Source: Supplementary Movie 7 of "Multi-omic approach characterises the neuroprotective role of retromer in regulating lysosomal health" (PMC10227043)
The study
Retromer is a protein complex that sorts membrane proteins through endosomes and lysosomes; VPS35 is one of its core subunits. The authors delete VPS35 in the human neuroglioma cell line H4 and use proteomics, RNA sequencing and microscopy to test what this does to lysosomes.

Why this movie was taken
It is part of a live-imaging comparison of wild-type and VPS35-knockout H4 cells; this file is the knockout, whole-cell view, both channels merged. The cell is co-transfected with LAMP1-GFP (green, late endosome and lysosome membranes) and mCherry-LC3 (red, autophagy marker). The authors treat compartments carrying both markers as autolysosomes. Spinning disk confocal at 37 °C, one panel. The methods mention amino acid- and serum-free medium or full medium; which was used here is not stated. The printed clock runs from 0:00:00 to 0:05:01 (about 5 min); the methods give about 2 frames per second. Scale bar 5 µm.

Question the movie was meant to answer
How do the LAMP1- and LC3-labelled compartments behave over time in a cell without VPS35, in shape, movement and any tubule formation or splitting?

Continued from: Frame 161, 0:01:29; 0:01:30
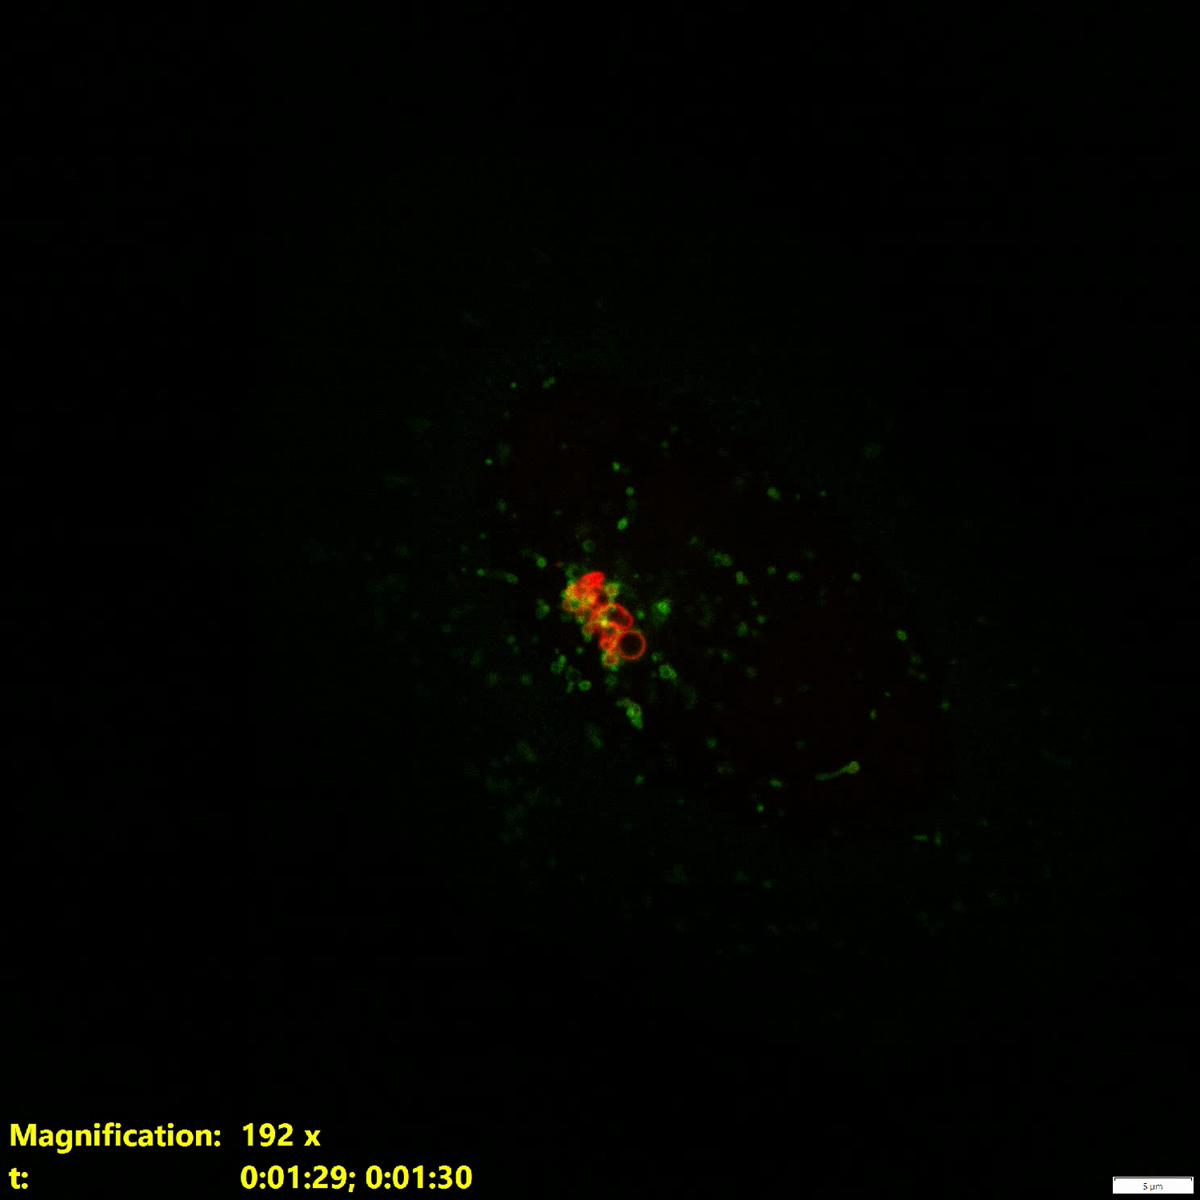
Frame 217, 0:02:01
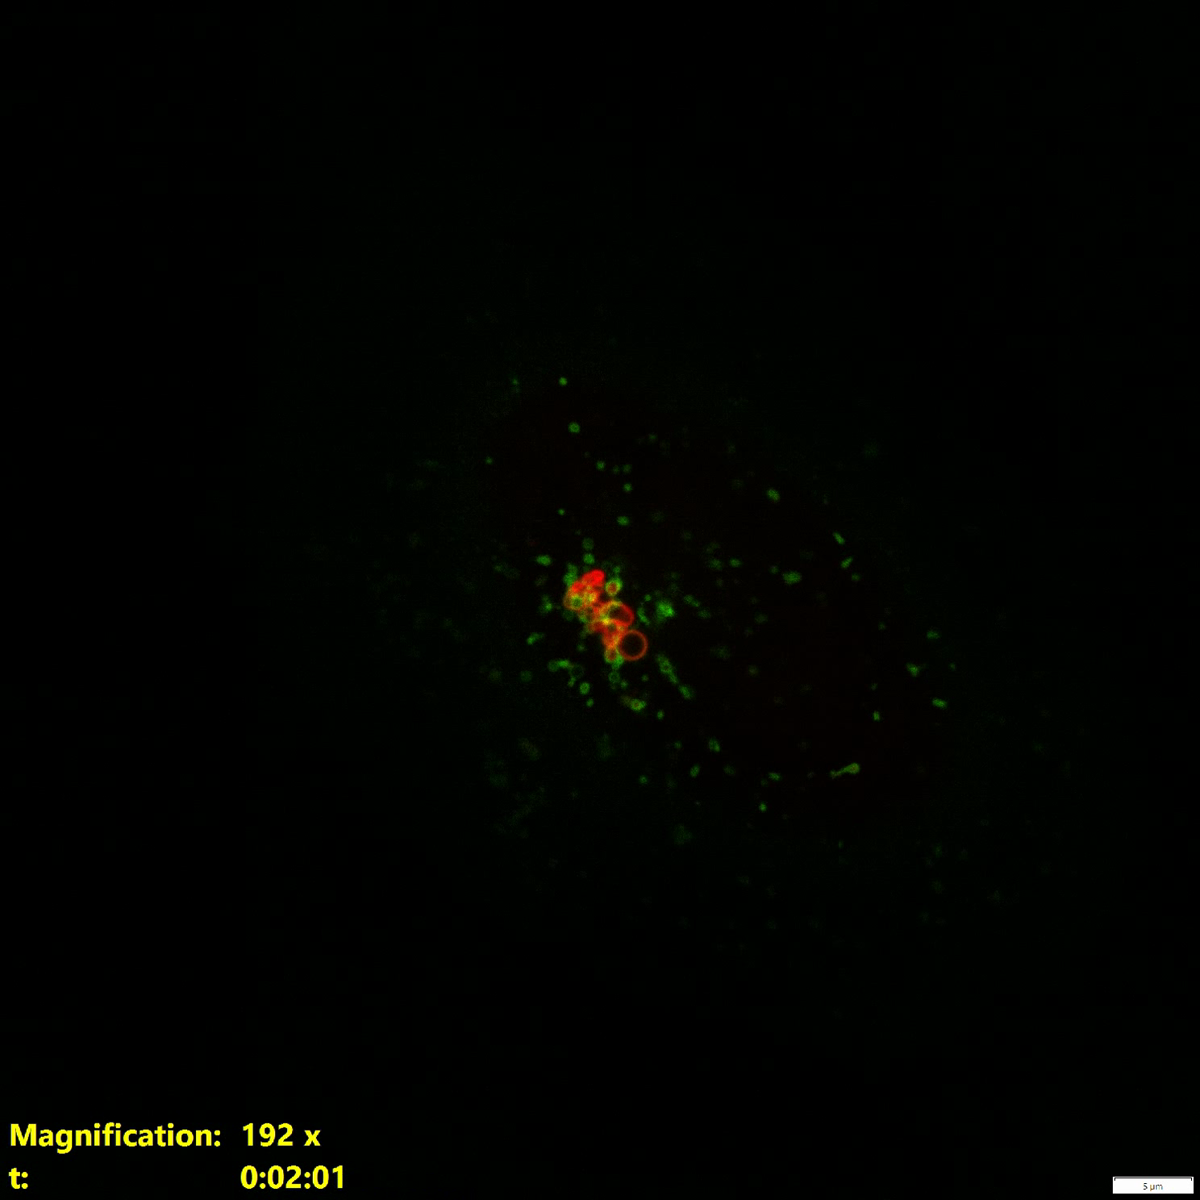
The distant LC3-positive compartment pulls its tubule in and sends it out again, so the membrane of an autolysosome in this VPS35-null cell can tubulate reversibly. Body and tail together shorten from about 2.8 µm to 1.4 µm by 1:41, and only the rounded body, about 0.9 µm across, is left at 1:45. By 1:48 a thin tail is back on the same side, and the whole stays near 1.9 µm through 2:01. The LC3 spot stays in the body throughout. Slow shortening followed by quicker regrowth would fit a motor losing and regaining its grip on a microtubule, though tilting out of focus could mimic it. Small LAMP1 dots lie beyond its tip late on, but whether any were cut from it is unresolved.

On the nuclear side of the LC3-rich cluster, a LAMP1 ring gives way to a beaded chain about 3 µm long, more like lysosomes in a row than one tubule. The clump below loosens into a smaller piece and separate dots. The cluster and its large hollow vesicle hold.

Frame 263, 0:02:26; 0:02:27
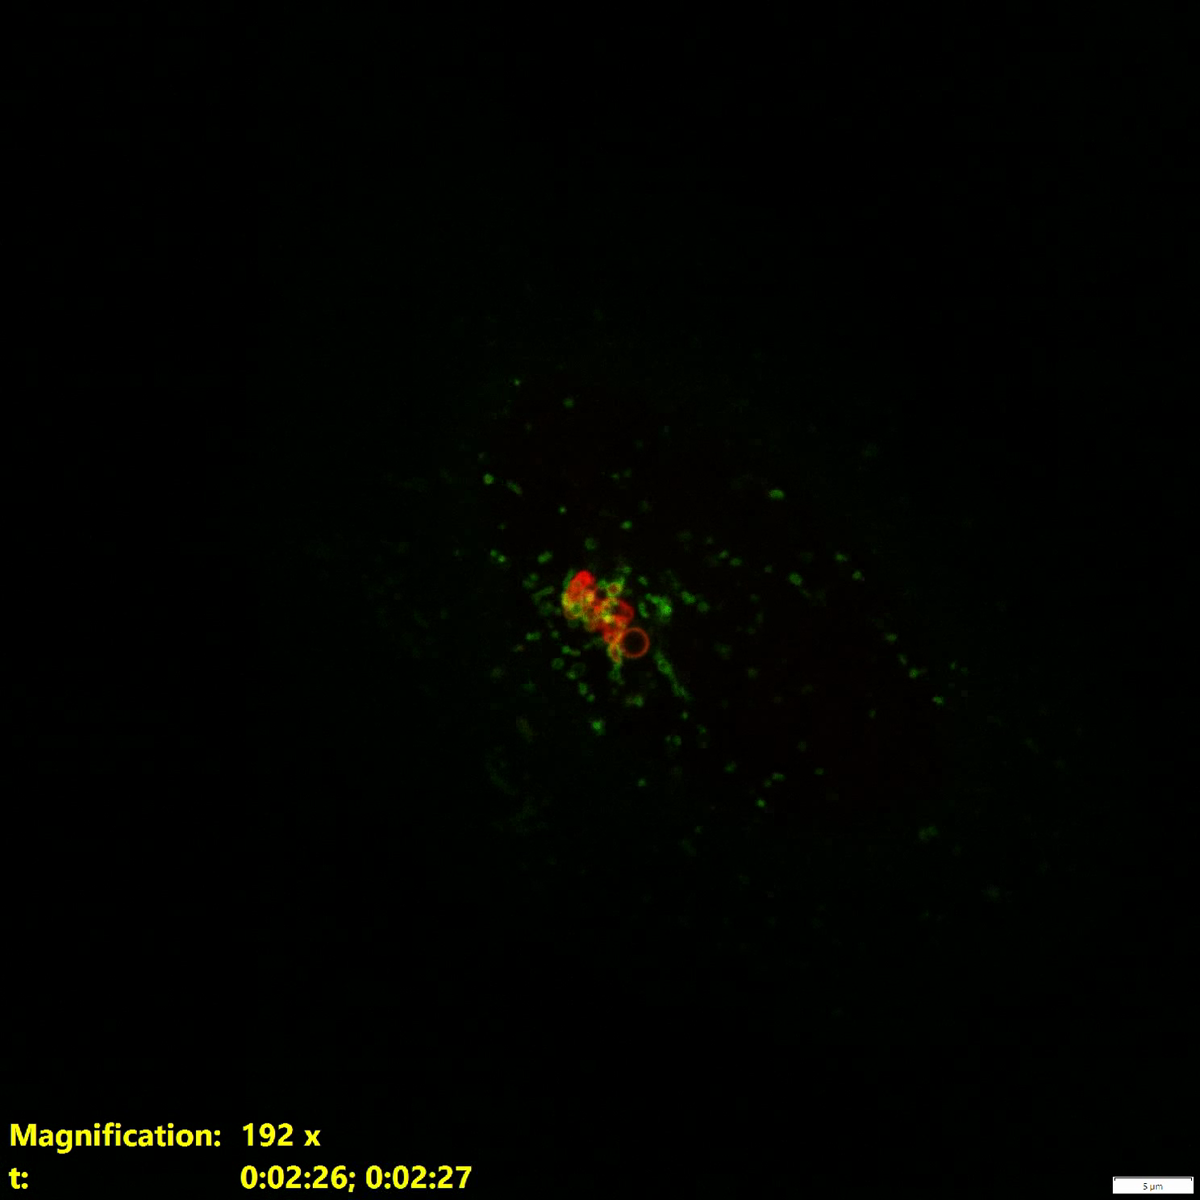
The best new tubule candidate is now next to the LC3-rich cluster, which supports continued tubulation without VPS35. On the nuclear side, just beyond the large hollow vesicle, the LAMP1 chain and the separate dot at its end become joined. From about 2:14 a ring-like body with a thin tail recurs, and by 2:27 the profile spans roughly 3 µm. This weakens my reading of that chain as only lysosomes in a row. Probably a lysosome is drawing membrane along a microtubule, although the remaining beading also fits lysosomes lined up on one track. No fragment is seen to be cut off, and LC3 is not evident.

The distant compartment still has a short tail at 2:09 and its LC3 spot, dims in LAMP1 from about 2:12 and is gone by about 2:19. Body, tail and LC3 are lost together, so it more likely left the focal plane than split.

Within the cluster, the uppermost LC3-rich body becomes more upright, while the large hollow vesicle keeps its size and LC3 rim. The anchored membranes remain flexible, with no visible fusion.

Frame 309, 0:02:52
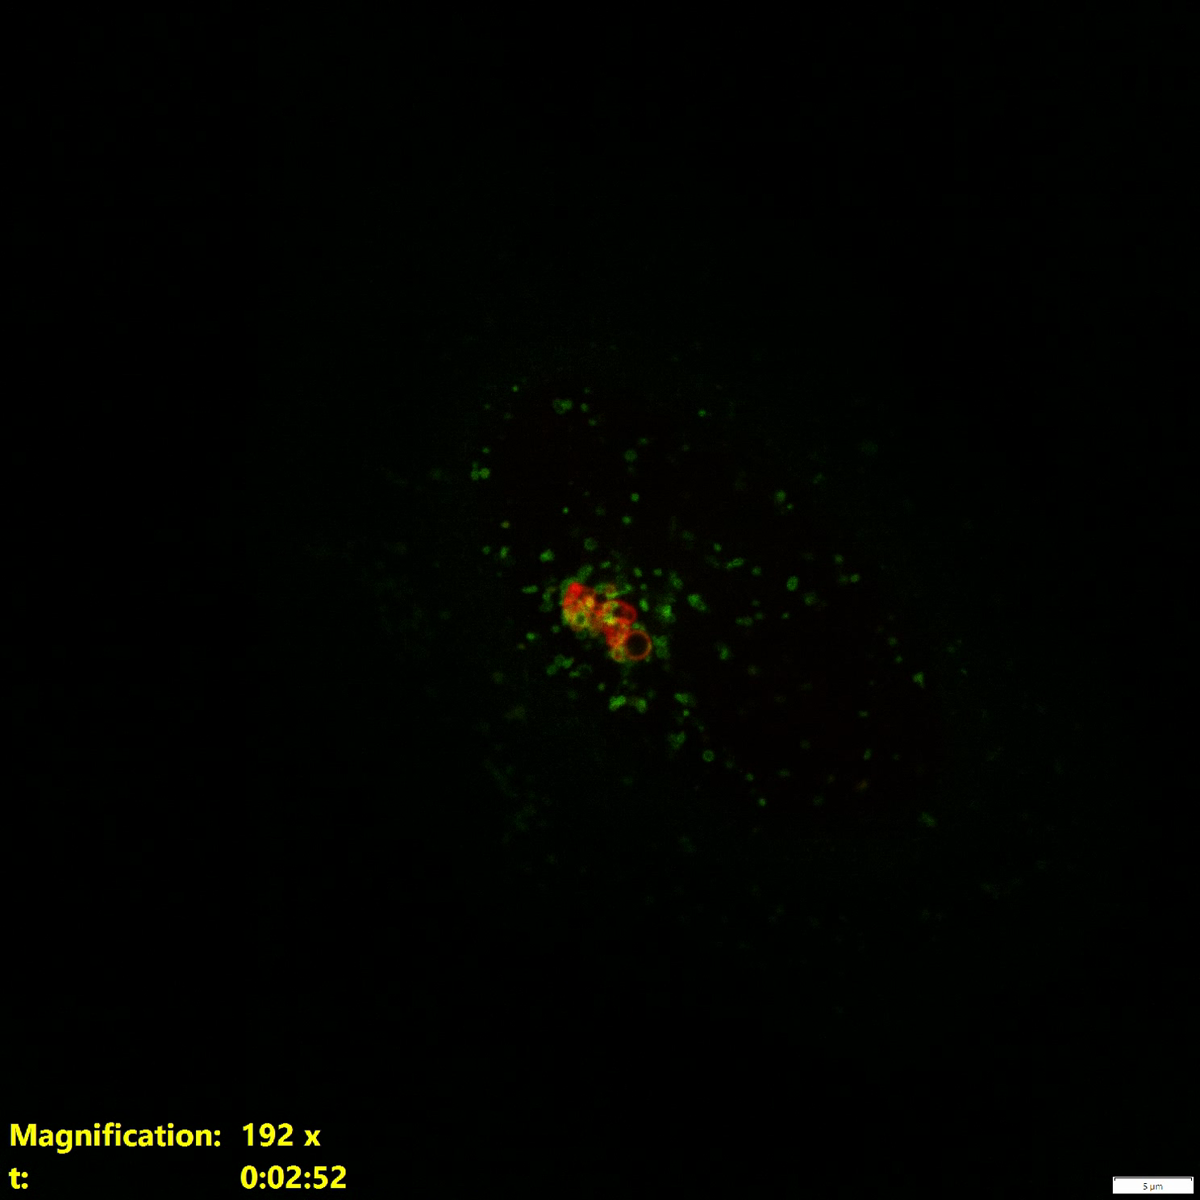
The LAMP1 profile on the nuclear side of the LC3-rich cluster resolves into a line of separate rings and dots. It already looks beaded and longer at 2:31, and by 2:40 the line spans roughly 6 µm, with a ring at its far end. The inner members then scatter, while the end ring stays near its new position through 2:52. Ring-shaped members suggest lysosomes with their own lumens carried along a shared microtubule, so this weakens my reading of a continuous tubule there. A tubule breaking into vesicles could leave a similar row, but no cut is resolved.

Below the cluster, a bright LAMP1 compartment comes within about a micrometre of a weakly LC3-positive body and appears to touch it by 2:52. This may be a lysosome docking on an autophagic compartment; their contents do not visibly merge.

The uppermost LC3-rich body becomes shorter, by reshaping or tilting. The large hollow vesicle keeps its size and shifts only slightly, with no clear gain of LAMP1.

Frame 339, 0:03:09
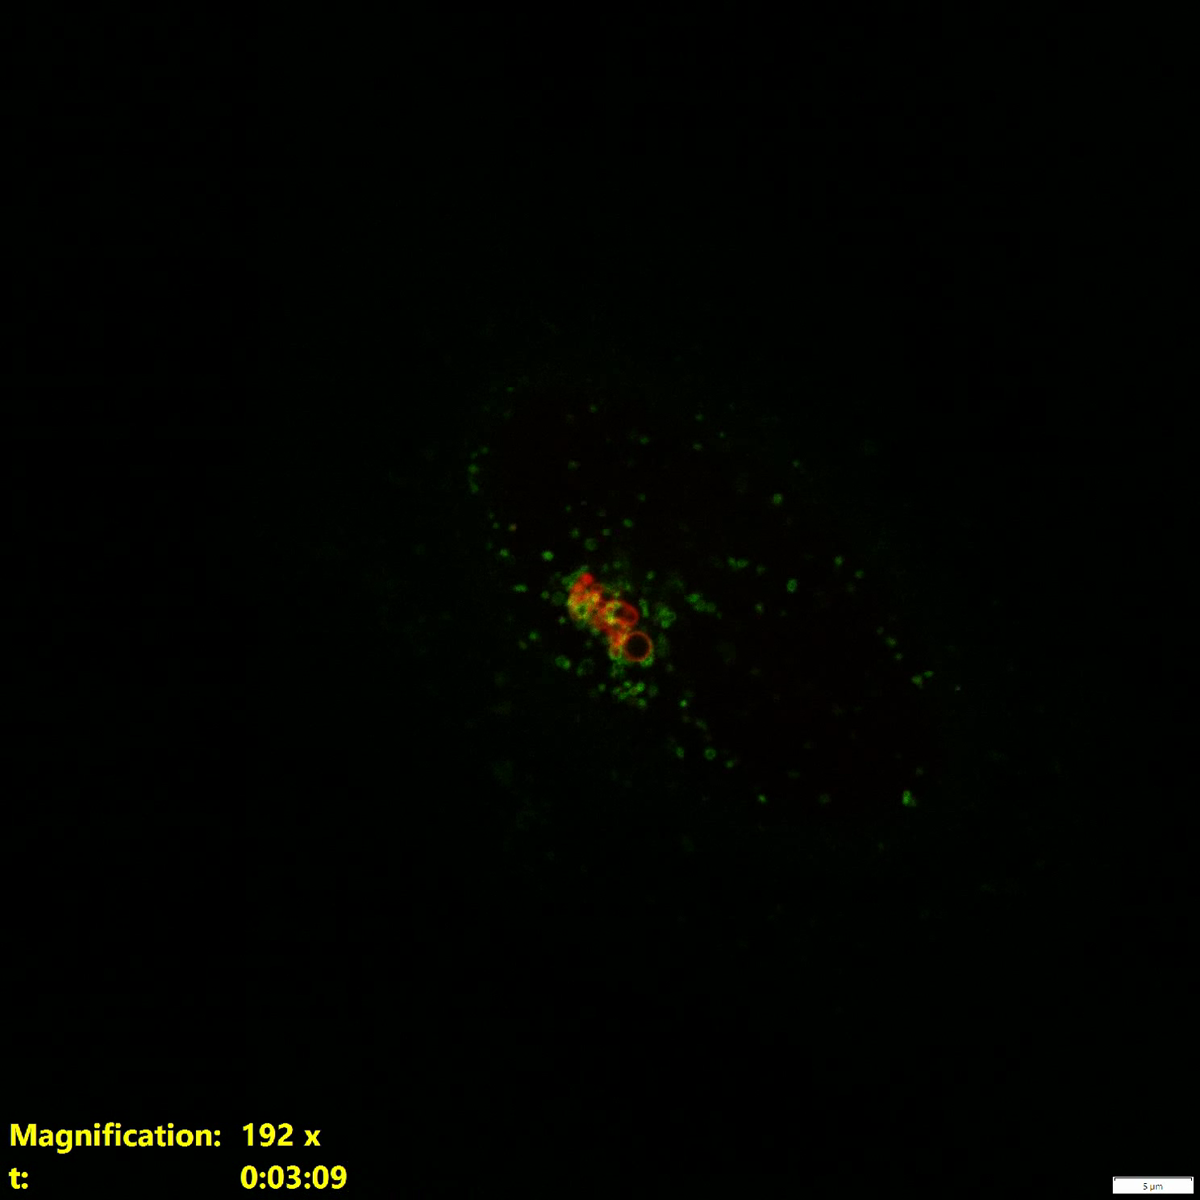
The LAMP1 compartments below the LC3-rich cluster gather and then spread again without visibly fusing. The two bright pieces there draw nearer the cluster by about 2:58, form a slanted, rod-like profile roughly 2 µm long around 3:01 to 3:04, and are a group of small dots and rings by 3:09. A tubule cut into vesicles would leave such a group, but separate pieces came before the rod and no scission is resolved, so lysosomes briefly aligned and then released fit better. The contact I suggested might be docking therefore looks transient, with no merging of LC3 and LAMP1 signals.

The uppermost LC3-rich body becomes smaller and rounder and sits nearly 1 µm farther outward. It is probably being pulled or pushed by its neighbours, though turning within the focal plane would also change its outline. The large hollow vesicle keeps its size and LC3 rim. LAMP1 patches now lie against its lower edge, which could be lysosome contact, but its rim has not clearly gained LAMP1.

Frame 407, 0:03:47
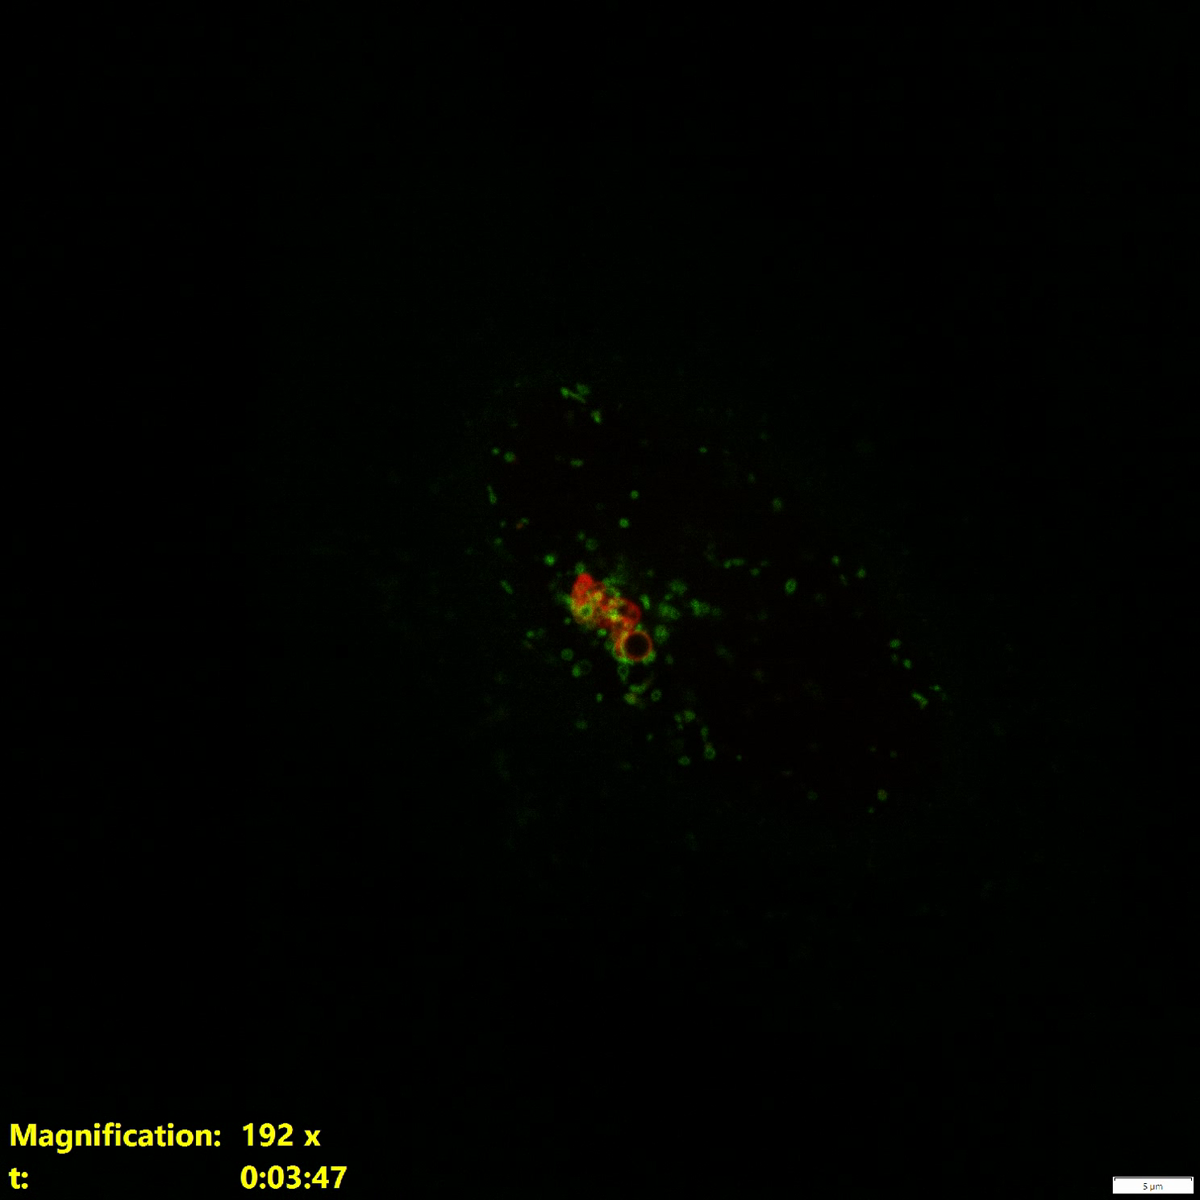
A slender LAMP1 tubule comes into view at the edge of the nucleus, about 13 µm from the LC3-rich cluster, and gives good evidence for tubular lysosomal membrane without VPS35. It appears near 3:36 as a straight rod about 1.6 to 1.8 µm long with no rounded body attached, kinks at 3:42, turns to a new angle by 3:43 and is still one continuous piece at 3:47, partly overlapping a ring-like neighbour. Bending and turning as one piece fits a single thin membrane better than lysosomes in a row; where it came from is not seen, and LC3 is not evident. Close by, a LAMP1 ring and a brighter compartment come together around 3:20 and part again by 3:32, more like touching lysosomes than scission.

Below the cluster, the dots regroup into a slanted profile by 3:28, tighten into a clump, and are separate rings again by 3:47, one with weak LC3. This repeated cycle favours reversible contact over fusion or scission.

The uppermost LC3-rich body is broader and taller again by 3:47, so its earlier shrinkage was reversible or a tilt. The large hollow vesicle holds its size; LAMP1 still lies along its lower edge, suggesting sustained contact with lysosomes rather than merging.

